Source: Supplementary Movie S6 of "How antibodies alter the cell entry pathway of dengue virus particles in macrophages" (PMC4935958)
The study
The authors add fluorescently labelled dengue virus particles, with or without bound antibodies, to mouse macrophage-like P388D1 cells and study how the particles enter, using live imaging, inhibitors and mutant proteins.

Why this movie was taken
It is part of the live imaging of the actin cytoskeleton during exposure to antibody-coated virus. Cells express eYFP-actin (green). Red spots are virus particles labelled with the membrane dye DiD and UV-inactivated. The movie legend says the virus is immature, prM-containing dengue virus with antibody; the main text says standard virus with antibody, so the virus type is unsure. Single panel, one focal plane, spinning disk confocal, 63x objective, 37 °C, one frame per 4.5 s. The movie starts about 4.5 min after virus addition; a companion movie covers the earlier minutes in the same cells. The legend gives 160 frames, the file has 170. No clock or scale bar is visible in the frames supplied.

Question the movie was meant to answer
How do the shape and actin of the cells behave over the minutes following this time point?

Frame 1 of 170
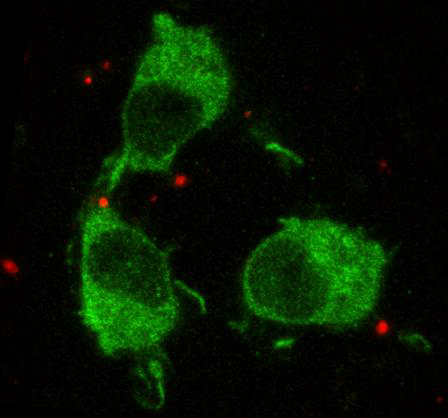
These are three mouse macrophage-like cells, professional engulfers that constantly remodel actin beneath their membrane. Monomers add to filaments at the edge, pushing out sheets and ruffles that can fold back and trap fluid or particles. Antibody on dengue virus can engage Fcγ receptors, which in other macrophages signal through Syk and Rho-family GTPases to drive local actin assembly. The experiment asks whether cells meeting such virus sustain this protrusive activity; UV inactivation means that any response reflects contact and entry, not replication.

About 4.5 minutes after virus addition, the cells are already protruding. eYFP-actin fills the cytoplasm, probably largely as unpolymerised monomer, and is sparse over the large, off-centre nuclei. Thin curved actin strips lie apart from the cell bodies, and a looped fold extends from the lower left cell; these are probably ruffles or lamellae whose connections lie outside this focal plane. An actin-rich process links the two left-hand cells, with a DiD-labelled spot at its lower end, though one plane cannot say whether that virus is bound or internalised. Most other spots lie off the visible cell bodies, and the largest are probably clumped virions. Whether virus provoked these protrusions cannot be judged from this frame, since macrophages also ruffle spontaneously.

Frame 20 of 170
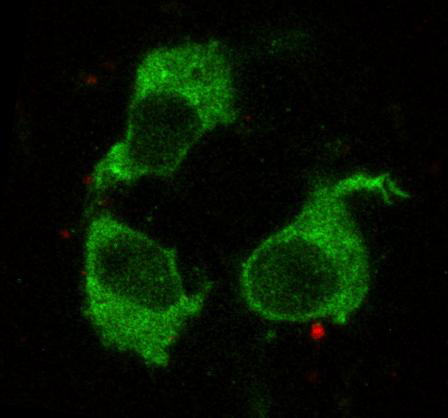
Over about 85 seconds the right-hand cell breaks its rounded shape and polarises. Its cytoplasm bulges toward a patch of actin-rich folds that first appeared apart from the body, and by now the two join as one bent arm with a frayed tip. This supports the earlier idea that the isolated strips are parts of ruffles connected outside the focal plane. Probably branched actin assembly drives the sheet outward while cortical contraction pushes cytoplasm in behind it.

The lower left cell turns its protrusions over just as fast. Its looped fold collapsed into a stub within about 30 seconds, and a side ruffle curled into a ring on a stalk, then disappeared. Such curling can close into a macropinosome, but no uptake is visible here.

A DiD-labelled particle briefly lay against the right cell's outlying fold, but ruffles also formed without visible virus, so contact is not clearly the trigger. Most particles change position too much to follow and are probably drifting freely.

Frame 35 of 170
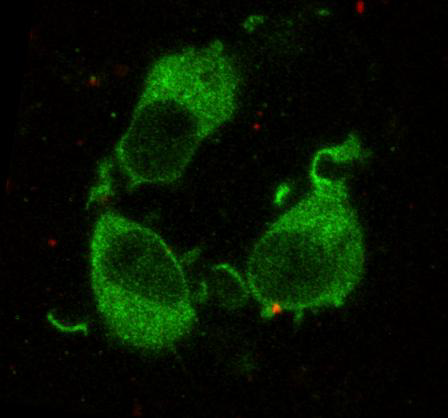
Over about 70 seconds the right-hand cell replaces its leading protrusion rather than lengthening it. The frayed arm shortens into a blunt, spiky cone within roughly 20 seconds, while a separate actin-rich patch brightens just beyond it. The two then join as a hooked fold around an open pocket. Filaments are probably disassembling in the old sheet as new branched networks grow nearby. The patch most likely rose from a ruffle above or below the focal plane. The pocket resembles an early macropinocytic cup, but it has not closed.

The lower left cell draws in its tapered tail and rounds up, probably by cortical contraction, yet keeps ruffling: its side fold loops, branches and shrinks, and a new thin strip appears on its outer side.

On the right cell's lower edge, a small knob forms before a DiD-labelled particle appears against it. Visible contact therefore did not start that protrusion, though the particle could have been out of plane, and binding is still unproven.

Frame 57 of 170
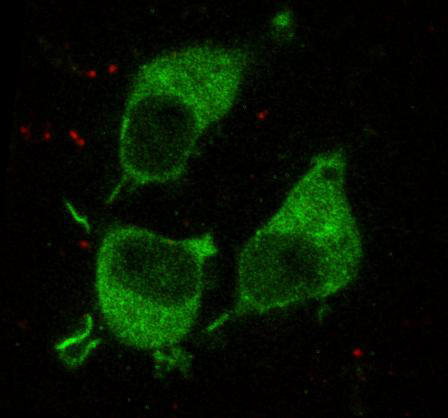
Over about 100 seconds the lower left cell builds and then dismantles a large ruffle on the side facing its neighbour. Frayed actin folds rise in the gap and join into a mesh within about 50 seconds, though one plane cannot settle which cell owns each fold. The mesh then breaks down as a dense actin wedge forms at the cell edge, spreads along the cortex over the nucleus and ends as a blunt knob. Probably the sheet folds back and its filaments are compacted, then disassembled. A faint DiD signal appears nearby only after the folds have formed.

The right-hand cell's open pocket disappears as cytoplasm fills the arm, which becomes two lobes and then one cone. The dark, round space near its tip could be a macropinosome or a gap between folds.

The upper cell tapers toward a transient actin-rich patch, while the process between the left-hand cells leaves only a thin spike. The particle at the right cell's lower edge comes and goes, so uptake is not shown.

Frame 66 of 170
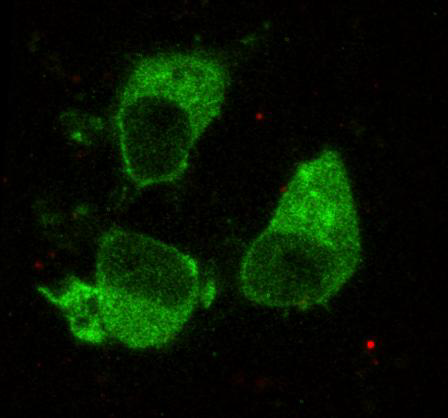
Over about 40 seconds, the lower left cell gathers its outlying actin folds into one large ruffle complex. Separate strips thicken and meet the cell body within about 15 seconds, then form a mesh around several dark pockets that becomes more compact. Probably branched actin assembly extends neighbouring sheets until they meet and fold inward. Such pockets could trap fluid, but one plane cannot show whether they are sealed.

Between the two left-hand cells, another strip lengthens, hooks, and closes into a small ring within about 35 seconds, then is lost one frame later. This resembles a macropinocytic cup closing, though a ruffle curling and dropping out of plane would look similar. No DiD signal is visible inside it.

Elsewhere, the right cell loses its rear spike and the dark space at its tip, and the upper cell's tapered end rounds. A patch flares and fades beside the upper cell where virus had been nearby, but particles do not stay with it. A particle reaches the right cell's flank; binding is unproven.

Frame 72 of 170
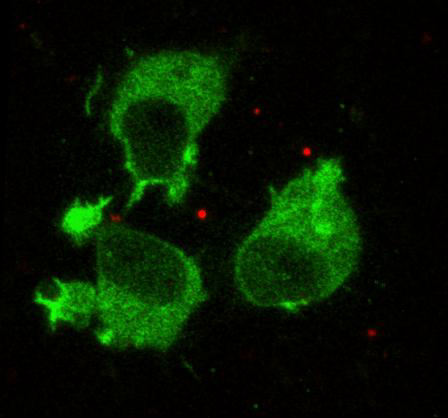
Within about 15 seconds, a dense actin mass appears between the two left-hand cells. A hazy patch there sharpens into a forked fold, then fills in as a spiky knot brighter than either cell body. Probably a ruffle rises into this plane and folds on itself, packing its filaments together; a small focus shift may contribute, since other strips sharpen at the same time. Its owner is unclear. A faint DiD signal lingers beside it for several frames but is first seen only as the fold sharpens.

The lower left cell's mesh becomes a broad lobe and loses its dark pockets, through either closure or flattening, then opens a new pocket at its spiky outer edge. On the opposite side, a patch joins the cell, extends as a spike and withdraws.

The upper cell grows two short, actin-rich legs. The right cell's tip narrows into a ragged knob; a particle that had touched its flank now lies clear, so contact did not lead to visible capture.

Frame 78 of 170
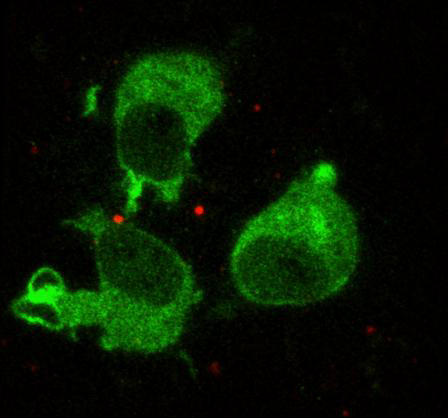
The lower left cell rebuilds its outer ruffle into two ring-like cups within about 27 seconds. The earlier pocket loses its rim, then a curved sheet grows from the remaining actin wedge. It bends back into a ring as a second outline appears beneath it within one frame, perhaps rising into the plane. Dense actin collects where they meet. These look like macropinocytic cups, but one plane cannot show sealing, and neither holds visible DiD signal.

The knot between the left-hand cells opens a central hole, dims and merges with the lower left cell's corner, which suggests that this cell owns it. Probably its packed filaments disassemble, although sinking out of focus could add to the dimming.

The DiD-labelled particle at that corner stays put and brightens as the nearby actin fades, so it is probably surface-bound without a visible actin cup. Particles away from the cells also stay still, so it could instead be stuck to the substrate.

The right cell's ragged tip rounds into a compact knob, and its lower-edge patch fades.

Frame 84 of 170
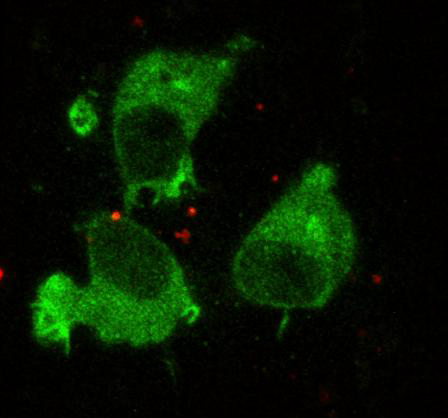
The lower left cell collapses both cups within about 25 seconds, by different routes. The upper ring shrinks steadily until its dark centre disappears, while the lower pocket's rim breaks into spikes that draw back as cytoplasm fills the lobe. The first could be a macropinosome sealing or a fold flattening; the second looks like an aborted cup. DiD-labelled virus touches the outer side of this ruffle, then appears beside the ring one frame later and is gone by the next, so these ready-formed cups show no visible capture.

New ruffling starts elsewhere: a flank knob on this cell curls into a small ring, and the upper cell's legs arch around a pocket. The patch beside the upper cell fades, then returns as an open cup and closes into a ring. That cell's shoulder also extends toward an outlying actin patch.

The corner particle persists without an actin cup. A fainter DiD spot moves with the lower left cell's shifting edge, which suggests attachment to the cell, though not entry.

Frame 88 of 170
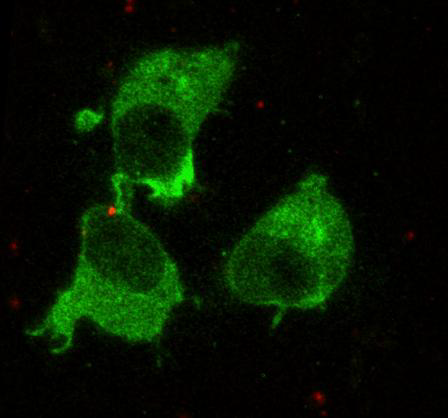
The lower left cell finishes dismantling its outer ruffle within about 18 seconds. The broad lobe packs into a dense wedge and then becomes a tapered arm with two thin tails, its actin no brighter than the cytoplasm. Probably filaments disassemble as the cortex retracts, leaving stretched membrane folds behind. Its flank ring opens, fades and almost disappears, consistent with a ruffle that failed to enclose fluid.

The upper cell concentrates actin instead: one leg and its pocket fill into a dense band that roughly doubles in area, while the other sharpens into a looped strand reaching the lower left cell's corner. A DiD-labelled particle that had hovered just off this edge closes the last gap within about 10 seconds, meeting actin that is already dense. Its signal drops within one frame, so departure, focus loss and uptake cannot be told apart. The ring-like cup beside this cell fills and shrinks to a knob, which cannot distinguish sealing from collapse.

The corner particle shifts steadily with the lower left cell's edge while a particle away from the cells stays put, so attachment to the cell now seems more likely than to the substrate. The strand's tip lies beside it, but no cup surrounds it.

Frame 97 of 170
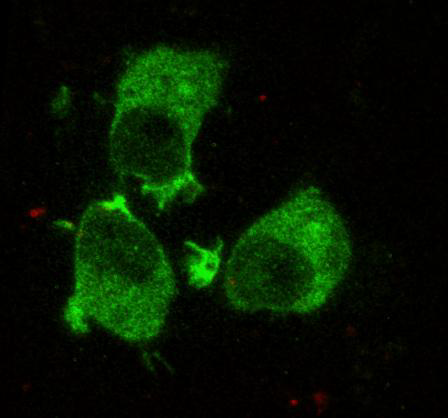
Over about 40 seconds, the lower left cell retracts old protrusions and concentrates actin at the virus-bearing corner. Its two-tailed arm shortens to a blunt knob within about 20 seconds. The strand toward the upper cell shortens into this corner as a dense cap, so it probably belongs to the lower left cell, not to the upper cell's leg as I suggested.

The DiD-labelled particle there dims, blurs into the actin and is barely visible by the end. It could be internalised or out of plane, but the strand was present beforehand, so virus-triggered assembly is unproven. A new flank spike carries faint DiD signal; which came first is unclear.

Between this cell and the right cell, a faint strip becomes a forked fold, then a dense, spiky knot around a small hole within about 18 seconds, probably a folding ruffle whose owner is unclear. A particle appears nearby only after the fork and is soon gone.

The upper cell's dense band frays around a small pocket. A faint DiD trace lies in the fold beside it for about 20 seconds, close to where virus had just met the band, so retained virus is possible but not clear. The right cell's lower spike withdraws.

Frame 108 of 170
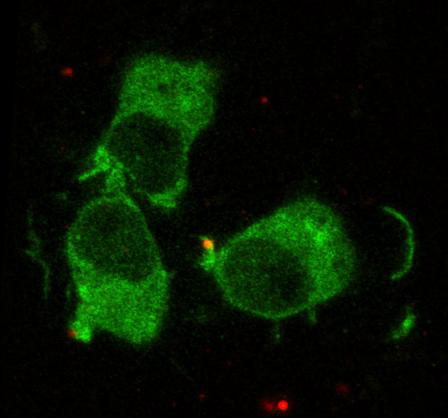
Over about 50 seconds, the lower left cell dismantles its dense corner cap. Actin first spreads along the cortex over the nucleus, peaking at about 18 seconds, then thins to a fine rim by 40 seconds as the flank spike withdraws. Probably filament disassembly outpaces new assembly. A faint DiD signal touches the cap near its peak but does not persist, so entry remains unresolved.

The knot between this cell and the right cell opens into a ring, shrinks, and joins the right cell's tapering edge, so the right cell probably owns it. A DiD-labelled particle appears against this tip, is lost for two frames while a stub there lengthens into a thin spike, and then sits on the tip with bright actin overlapping it. The protrusion existed first, but the spike's growth could be a response to contact. Another particle meets the lower left cell's side knob. Ruffles can therefore intercept virus, although binding is unproven.

Long actin arcs appear beyond both cells and shift inward, probably ruffles sweeping back over thin lamellae outside this plane; the left one breaks up. A strip beside the upper cell joins its flank, and a mesh bridges toward the lower left cell.

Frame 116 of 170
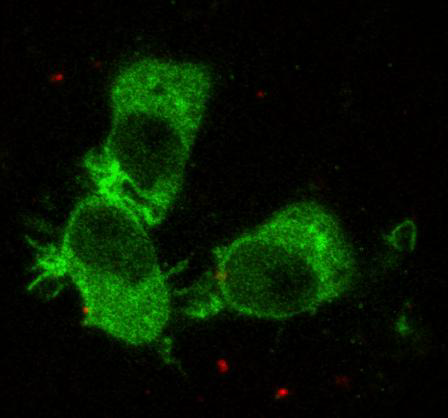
Over about 36 seconds, the lower left cell gathers a distant ruffle back to its body. The broken arc beyond its flank moves inward, branches and joins the cell as a spiky actin tuft, supporting the idea of a ruffle sweeping back over a thin lamella; retrograde actin flow probably carries it. The right cell's outer arc meanwhile curls into a small loop, and a new ruffle fills in against that cell's lower flank.

Between the two left-hand cells, a looped fold and a corner pocket give way to dense, parallel actin strands along the contact, mostly in the last 15 seconds. Overlapping ruffles probably pack together here.

The right cell's tip withdraws with its DiD-labelled particle still on it. Actin overlaps the particle at first, then thins by about half within 10 seconds. The signal stays strong for about 18 seconds, then drops sharply, leaving a trace in the stub for two frames. This is the nearest thing to a capture so far, but a particle later lies just off the tip, so release is as plausible as uptake. The lower left cell's side knob also retracts, and intermittent DiD signal follows its edge, suggesting attachment but not entry.

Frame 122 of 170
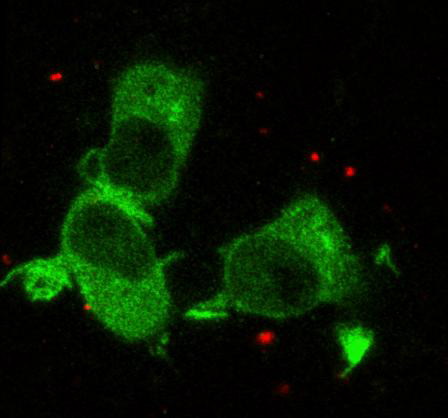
The right-hand cell probably raises and compacts a new ruffle beyond its lower flank within about 27 seconds. A faint patch becomes an actin mesh, then a hollow triangle that fills into a dense wedge with a tail, while an older patch beside it fades. Its attachment lies outside this plane, and rising into focus may add to the brightening. Visible DiD signal touches only the finished tail, so virus contact did not visibly start this fold. The cell's outer loop meanwhile collapses into a bent strip and moves inward, and its opposite ruffle condenses into a thin bar.

The lower left cell's spiky tuft closes on itself: tips join into loops within about 10 seconds, then shrink to a meshed ring, resembling a macropinocytic cup, with sealing unproven. At the contact with the upper cell, strands compact into a band and a thin loop opens beside it.

A DiD particle stays on the lower left cell's flank without an actin cup, strengthening the case for attachment alone; others pass the right cell without visible capture.

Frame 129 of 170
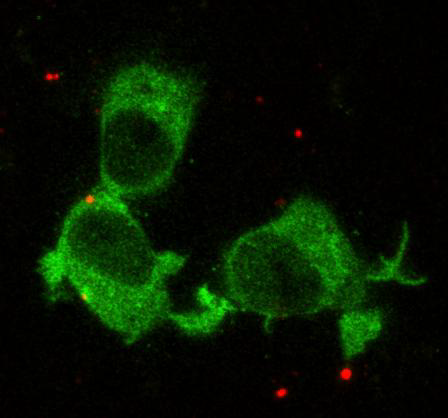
The lower left cell takes its outer ruffle apart within about 30 seconds. The meshed ring fills into a dense lobe by about 15 seconds, then shrinks to a ragged tuft against the cell. The pocket could have sealed or been squeezed flat, but no separate vesicle is visible. Meanwhile, the spike on the opposite flank broadens into a lobe, while the actin band at the contact thins and the upper cell's loop collapses.

A DiD-labelled particle brightens within the cortical actin near this contact, after a faint trace there. It probably moves into focus; whether it is the corner particle lost earlier is unknown. The flank particle now coincides with a small actin spot, about 1.5 to 1.9 times as bright as the cortex beside it, which was absent while the particle lay on the edge before. Local assembly around virus beginning to enter would explain this, although no cup shape is resolved.

The right cell's bar widens into a hooked sheet and its outer strip grows three thin arms. Its dense wedge dims and spreads as the tail shortens, leaving virus just off the tip: contact has not visibly pulled it in.

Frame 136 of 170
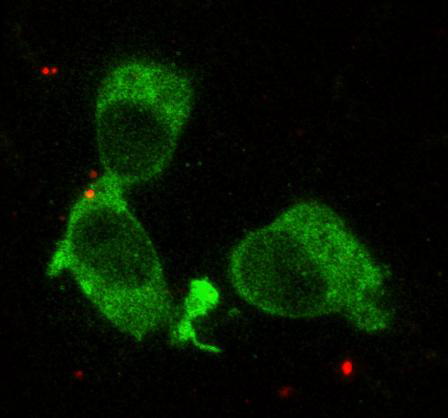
The right-hand cell gathers its outlying protrusions into one leading end. The three-armed strip shortens and thickens within about 10 seconds; cytoplasm then occupies it and the neighbouring wedge, and by about 25 seconds both form a ragged cone. This supports their being one cell's ruffles joined outside the focal plane. The virus at the wedge's tail stays behind as the tail withdraws, so that contact produced no capture.

The hooked sheet between the lower cells frays, then curls into a ring that fills to a dense knob within about 15 seconds, probably folding and compacting its actin; cup closure is possible. It loses its strand toward the right cell, so my assigning it to that cell is now doubtful. A particle touches the sheet before the ring appears, but is gone one frame later.

The lower left cell withdraws its flank lobe within 18 seconds. Its flank DiD signal fades beside a persistent actin patch, through entry or focus loss, while the particle at the contact remains steady in the cortex without an actin cup.

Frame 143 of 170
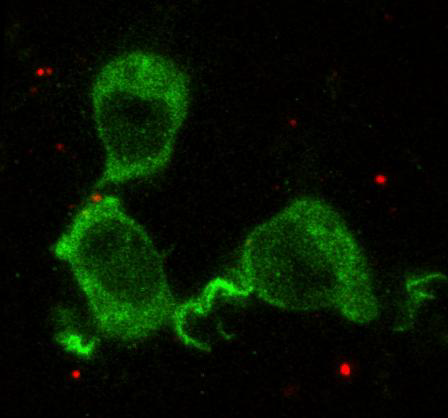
The ruffle between the lower cells unfolds, which favours reversible compaction of its dense knot over a sealed cup, although a vesicle leaving this plane would not be seen. Within about 15 seconds the knot becomes star-shaped and grows arms, then opens into branched strands and finally one wavy band spanning the gap between the two cells. Probably its packed folds spread while some filaments disassemble. The band now reaches the right cell's edge as well as the lower left cell's side, so its owner remains unclear.

The two left-hand cells pull apart, and their broad contact thins to a thread. The DiD-labelled particle stays at the junction but now sits on the outer edge instead of within the cortical actin, favouring surface attachment over entry.

The right cell's ragged cone smooths into a blunt lobe, and a small ring at its tip disappears. Beyond it, a faint arc becomes a branched strip. Near the lower left cell, a hazy patch sharpens into a folded tuft. A particle was already nearby, but it stays put and clear of the actin, so a trigger is unproven.

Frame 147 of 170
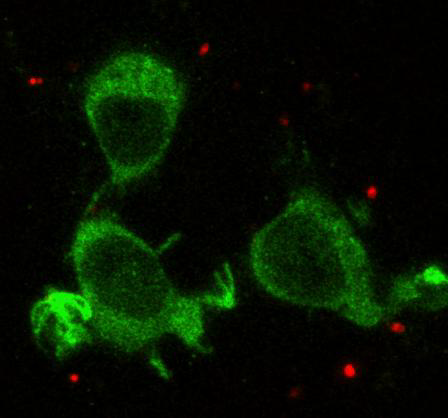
The lower left cell builds a large ruffle within about 18 seconds. Its small tuft becomes two dense actin masses by 9 seconds; these merge, then open into curved folds around dark pockets against the cell's flank. Probably neighbouring sheets grow by branched assembly and fold together, with some actin rising into the plane. The DiD-labelled particle that was already nearby stays outside. A second, fainter DiD signal shows on the outer fold only once the ruffle has formed, so contact did not visibly start it. The opposite end of the same flank loses its knob, so assembly is local and not cell-wide.

This cell also fills the base of the wavy band with cytoplasm, while the band's frayed tip lets go of the right cell. The band is therefore probably the lower left cell's protrusion.

The right cell's outlying strip loops, compacts into a bright knot and joins its tip as cytoplasm appears between them. Virus appears near that tip only afterwards. The particle at the thinning junction dims without an actin cup, through focus loss or entry.

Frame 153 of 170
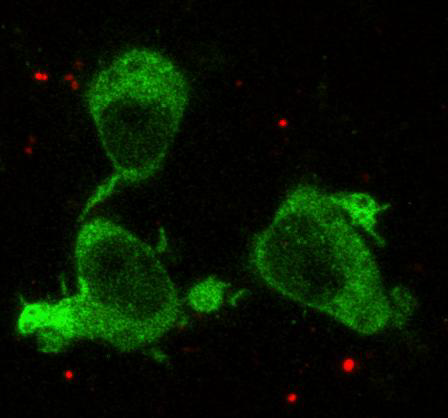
The lower left cell concentrates its protrusive activity on the flank where its ruffle was growing. Within about 13 seconds the curved folds around the dark pockets open into spikes, so those pockets did not visibly seal. The actin then packs into a dense wedge, and cytoplasm widens its base into a thick arm with a small ring at its tip. Meanwhile the opposite lobe withdraws, leaving a rounded patch separated in this plane. Probably cortical contraction retracts one side while branched assembly supports the other. A faint DiD signal overlaps the already built ruffle for several frames, then is lost, through entry or focus change.

The right cell trades its leading tip for a flank ruffle: the bright knot disappears, while a hazy patch sharpens, joins the cell and becomes a spiky mesh. Virus was beside this patch before it grew, so a trigger is possible, but the particle appears only intermittently. Another particle touches the withdrawing tip, then vanishes.

The thread between the left-hand cells thickens from the upper cell, which probably owns it.

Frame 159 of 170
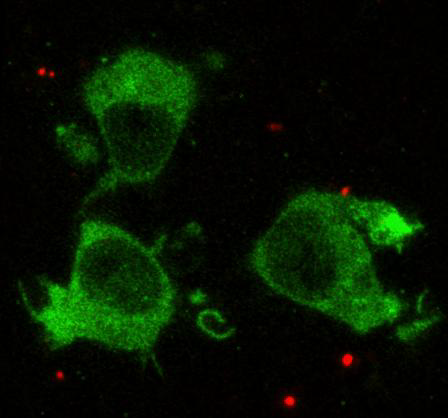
The right-hand cell expands its flank ruffle, then compacts it, within about 27 seconds. The spiky mesh opens into curved folds around dark pockets, then packs into a dense, pointed mass, probably as branched sheets grow and fold together. A DiD-labelled particle reaches the ruffle's base only after the mesh has formed and stays for about 18 seconds. It ends on the cell's outer edge without an actin cup, which suggests surface binding and not entry.

The lower left cell throws a thin loop from its arm within one frame. Virus sits on this strand for two frames, drops from view and briefly returns beside it, so it may ride the loop in and out of the plane. The loop opens without closing and the arm's dense actin thins to cytoplasmic level, so no capture is visible. The rounded patch it left behind shrinks to a knot beside a new, still open, C-shaped fold.

Beside the upper cell, a strip widens into a hazy lobe. Virus had been nearby beforehand, so a trigger is possible, but those particles do not stay. The thread toward the lower left cell fades.

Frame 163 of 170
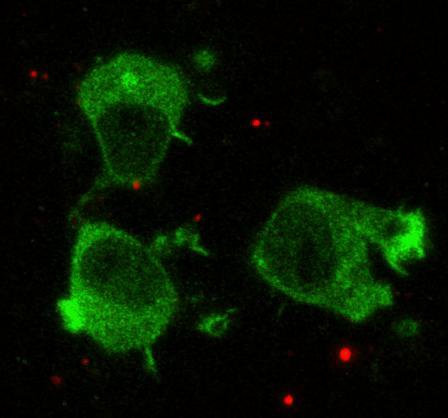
The right-hand cell converts its flank ruffle into a broad arm within about 18 seconds. Cytoplasm fills the gap behind the dense actin, which stays concentrated at the far edge and then spreads into a spiky front around a dark pocket. Probably branched assembly persists at that front while cytoplasm flows in behind. The DiD-labelled particle at the ruffle's base is gone one frame later, which weakens my case for stable binding; one at the tip, perhaps the same, also vanishes without a cup.

The lower left cell does the reverse: its arm and loop withdraw as actin packs into a dense cap on that flank. Virus touches this edge during retraction but does not stay. Its C-shaped fold narrows into a small ring, possibly a closing cup, with no visible virus inside, while a faint patch sharpens into a forked fold meeting its opposite flank.

Rounded lobes beside the upper and right cells swell, then the first disappears and the second shrinks to a small patch within one frame, through retraction or leaving the plane.

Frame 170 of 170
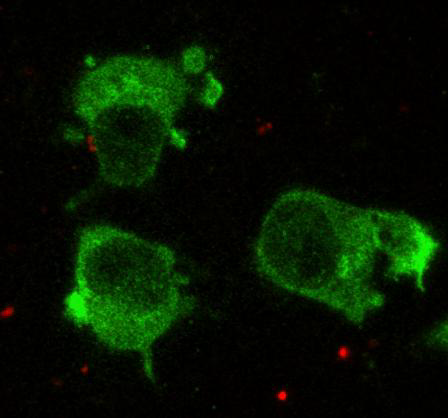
The right-hand cell remodels the front of its broad arm without retracting it. Its dense actin splits into parallel spikes, spreads into a dimmer lobe, then regathers within one frame into a wedge that ends as a pointed front with a tail. Probably old filaments disassemble while new assembly restarts at the edge. Two dark, roundish spaces appear near the arm's base; they could be macropinosomes or gaps between folds, and neither holds visible DiD signal.

The lower left cell's small ring fills, shrinks and disappears, through sealing or collapse. Its forked fold thins to a spike that withdraws, while the flank cap persists. Beside the upper cell, an arc and a side spike each curl into rings; the spike's ring then fills to a knob. Virus reaches that cell's opposite edge beside an actin patch already faintly present.

About 17 minutes after virus addition, ruffling remains vigorous. A few particles met or carried local actin earlier, most clearly on the right cell's withdrawing tip, but none was followed into a cell. The movie shows sustained activity but cannot by itself establish that antibody-coated virus causes it.

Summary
These macrophage-like cells continually build and dismantle actin-rich folds of their surface. Branched assembly probably extends sheets, contraction and disassembly withdraw them, and cytoplasm fills the protrusions that persist. In other macrophages, Fcγ receptors engaged by antibody drive actin assembly through Syk (PMC12872395).

Times are from movie start; add 4.5 min for time after virus. The right cell polarises by 1.4 min. Around 4–6 min the lower left cell builds meshes and ring-like cups, then collapses them within tens of seconds, while a dense knot forms at its corner near the upper cell (5.3 min). By 8 min its actin cap has thinned, long arcs lie beyond the lower two cells, and the right cell holds a virus particle on an actin-rich tip. Near 10.6 min a compact knot opens into a wavy band. The lower left cell then builds a flank ruffle and withdraws it by 12.2 min, as the right cell converts its own into a broad arm that persists to the end (12.7 min). Virus repeatedly touches cells, but no particle is followed into one.

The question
The movie answers the descriptive question clearly for these three cells: shape and actin remain highly dynamic until about 17 min after virus addition. Frames 1, 72, 108, 143 and 170 show different protrusions each time, while cell bodies shift only modestly. Individual folds change within 10–30 s. Folds lying apart from the cell bodies average about 3% of cell area, dip near the middle of the movie and recover, so there is no lasting decline.

The companion movies support a change from baseline. The same measure gives about 0.4% in these cells during the first minutes and 0.3% in a mock-treated cell, which mostly keeps one small actin knob. The comparison is weak, with one closely cropped mock cell, only 26 early frames and a possibly different focal plane. Cause stays open: macrophages also ruffle without virus (PMC8355319), many folds precede visible contact (frames 35 and 57), and the virus type is unsure.

Whether cups seal is only partly answered, because one plane cannot separate closure from folding or focus change.

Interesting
A ruffle may have hauled virus toward a cell. At frames 104–112 a particle met the right cell's tip, a spike lengthened there, and the particle then rode the withdrawing tip with actin overlapping it, before its signal dropped. The companion uptake example looks similar: a particle on a ruffle tip is drawn to the cell body within about 25 s. Here release is as plausible as uptake, so confidence is low. Volumetric imaging with a surface-quenchable virus dye would decide.

Virus held at the cell edge behaves in more than one way. A particle followed the lower left cell's moving corner from about frames 72 to 97, and one held that junction around frames 129–147, neither with a resolved cup. A third sat on that cell's flank for about 50 s, then coincided with an actin spot 1.5–1.9 times brighter than the nearby cortex (frames 126–129) before its signal vanished. Receptor binding followed by occasional local assembly would fit, with moderate confidence for attachment and low for entry. Fcγ receptor blockade with TIRF imaging could test it. In primary human macrophages, enhancing antibody did not change the numbers of bound or internalised particles (PMC4933910), so strong ruffling need not mean more uptake.

Actin knots can probably be reversible. Between frames 133 and 143 a ring filled into a knot, then unfolded into a band. Filling of a ring therefore need not mean macropinosome sealing; in other macrophages even spherical cups can collapse when PI3-kinase is inhibited (PMC8355319). I am fairly confident of the unfolding, less so of its mechanism. Fluid-phase dextran with a membrane marker would test it.

Protrusions may compete within a cell. Between frames 143 and 153 the lower left cell grew one flank's ruffle while the opposite lobe withdrew. Shared actin or cortical tension could link them, but this is one tentative example. Local photoactivation of Rac, with actin and myosin imaging across many cells, could test it.

